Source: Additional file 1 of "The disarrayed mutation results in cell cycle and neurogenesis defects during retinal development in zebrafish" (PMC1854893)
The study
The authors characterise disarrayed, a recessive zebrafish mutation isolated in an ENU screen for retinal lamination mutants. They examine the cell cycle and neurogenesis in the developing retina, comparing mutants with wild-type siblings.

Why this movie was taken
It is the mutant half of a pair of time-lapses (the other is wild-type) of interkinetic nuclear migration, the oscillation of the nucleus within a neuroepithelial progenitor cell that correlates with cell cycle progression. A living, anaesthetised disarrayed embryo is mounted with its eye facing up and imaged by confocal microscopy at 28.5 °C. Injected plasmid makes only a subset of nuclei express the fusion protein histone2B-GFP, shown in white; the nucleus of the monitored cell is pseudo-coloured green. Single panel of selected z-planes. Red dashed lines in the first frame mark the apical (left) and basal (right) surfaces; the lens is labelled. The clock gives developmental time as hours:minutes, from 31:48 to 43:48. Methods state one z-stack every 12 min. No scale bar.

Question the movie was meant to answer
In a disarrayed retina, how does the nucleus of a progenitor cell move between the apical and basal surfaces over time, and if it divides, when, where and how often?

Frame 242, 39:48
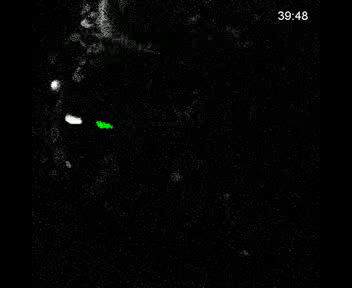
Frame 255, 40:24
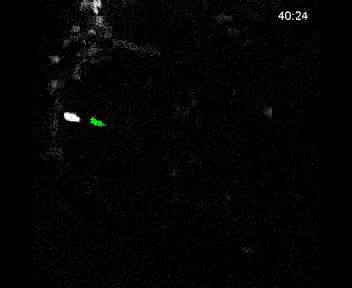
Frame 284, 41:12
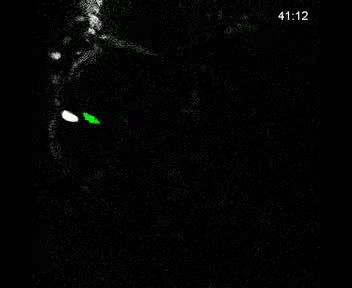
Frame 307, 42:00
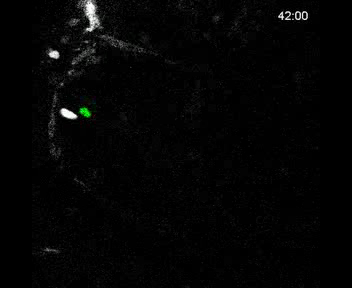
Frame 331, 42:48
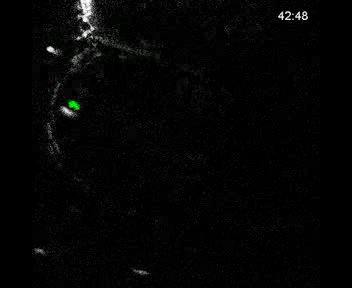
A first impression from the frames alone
The pre-mitotic apical return is long and stepped, and its fastest steps come last. Seen: the nucleus advances apically without any matching move of its neighbour by 40:00. It pauses, steps again by 41:00, moves faster by 41:24-41:36, stalls at 41:48-42:00, and makes its largest step by 42:12, just before the authors' division mark at 42:24. Known: wild-type retinal nuclei usually make one fast, directed, actomyosin-dependent run in late G2. Inference: G2 could be prolonged, the pull could engage repeatedly and fail, or passive apical displacement could precede a short true run. A stretched G2 would be a specific version of slow cycling. The wild-type companion gives an interval between divisions but says nothing about which phase changes.

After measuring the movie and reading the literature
Slow nuclear climb, then one larger hop
In a zebrafish eye mutant with a slow cell cycle, the one nucleus followed crept toward the surface where cells divide for about two hours and then made one larger hop just before its marked division; pauses in the climb could not be told from tracking noise, and the hop falls where the displayed image also changes.

Before dividing, the nucleus of a retinal progenitor must return to the apical surface. The question was whether a disarrayed nucleus does this in a long, stepped climb with its fastest move last. What would decide the cause cannot be tested here: the file has no phase marker, no myosin reporter and no stage-matched wild type, and it follows one nucleus through one division.

The long climb is there. From 39:36 to 41:36 the nucleus moves 22 px apically while the apical band stays put. A random walk with its earlier step size rarely gives this (p=0.0004). The steps are not established: a line plus tracking noise fits up to 42:00. That test would catch steps of 7 px or more almost always, but a staircase like the claimed one only 70% of the time, so small pauses are unproven rather than refuted.

The last move is larger. Between 42:00 and 42:12 the coloured object shifts 13 px apically, 6.5 standard deviations beyond its earlier steps. Against taking it at face value, the displayed scene changes at that timepoint: its correlation drops, the apical band brightens and the neighbour loses half its signal before recovering. A plane switch by the authors is the likely reason (inference). The neighbour hardly moves, so drift is excluded, but the paint hides the signal and no third body appears after the marked division.

The wild-type movie gives weak support. A hop of about 11-13 px comes one timepoint before 1 of 6 division marks. The other five show none in the pooled green outline, where touching nuclei cannot be separated. My first fitted apical curve gave a much smaller approach for that hop, so its size depends on the line used.

The source paper already reports the main biology: basal-to-apical speed of 7.0 against 27.1 um/h, more stationary nuclei, and G2+M 1.42-fold longer. Short fast premitotic runs are known in wild-type zebrafish retina, and long, paused ascents in crowded mouse neuroepithelium. A rough scale puts the ramp near 7 um/h and the last step near 40 um/h (inference; no scale bar).

What is left is narrow: in one mutant nucleus a slow ascent ended in a larger step. Whether disarrayed lengthens the lead-in but spares the terminal run is an open question, best answered with PCNA and H2B imaged every 1-2 min in stage-matched siblings.

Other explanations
1. Repeated engagement and failure of the apical pull: about 10%. For: slow intervals at 40:24-40:48 and 41:48-42:00. Against: no excess over line plus noise, although the test finds such a staircase only 70% of the time. No myosin data.
2. The ramp is passive or crowding-driven movement in S or early G2, with no prolonged G2: about 18%. For: density-linked slowing and pausing in mouse, stochastic interphase motion in zebrafish retina. Against: net movement exceeds a simple random walk (p=0.0004), though a biased drift is not excluded.
3. Display or identity artefact at 42:12 (planes re-selected, or the label moved to another body, possibly a sister plate of the white neighbour): about 20%. For: correlation drop, neighbour halving and thinning, two parallel bars in frame 313, two bodies throughout, green object back at x=77-80 by 43:00-43:48. Against: the neighbour fades far below half and recovers, more like focus than division; authors had the stack.
4. Whole-eye drift: about 2%; band fixed, neighbour moves 1.4 px.

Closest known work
Nearest: PMC1854893 (opened, source). Same: slow basal-to-apical movement, stationary nuclei, longer G2+M in this mutant. Left as new: only the time course before one mitosis.
PMC2791877 (opened, wild-type zebrafish retina): persistent apical runs of 5-30 min before mitosis, otherwise stochastic motion. Differs: no disarrayed mutant, no 2-h ramp in the passages read.
PMC11659106 (opened, mouse telencephalon): apical nucleokinesis lasts 95.7 min at E11, 154.6 at E12, 180.9 at E13, with more pausing, linked to crowding. Differs: tissue and cause.
PMC10609122 (opened, chick neural tube): vinculin loss slows apical movement and arrests G2. Differs: gene and tissue.
PMC7538155 (opened, zebrafish retina): rapid G2 run about 8% of the cycle, citing Leung 2011.
PMC3029264 (opened, rat retina): PAF blocks IKNM at S/G2 while escaping cells keep their velocity.
Leung 2011 and Baye and Link 2007: not found by search, not opened.

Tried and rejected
Stepping test: no excess, with limited power. Global drift: rejected. Wild-type mixture and watershed splits: unreliable for touching nuclei; the first fitted apical curve gave only 24.7 to 21.5 px for the hop, and its point set appears to include label text; the line re-read by hand without text gives 47 to 36. The hop size therefore depends on the line chosen. Pooled apical-edge measure at all 6 wild-type marks: a hop just before 1. Neighbour as the dividing cell: not excluded. Withdrawn from my first draft: that a fast hop is a general feature of the wild-type movie, and that step noise rules out a failing pull.

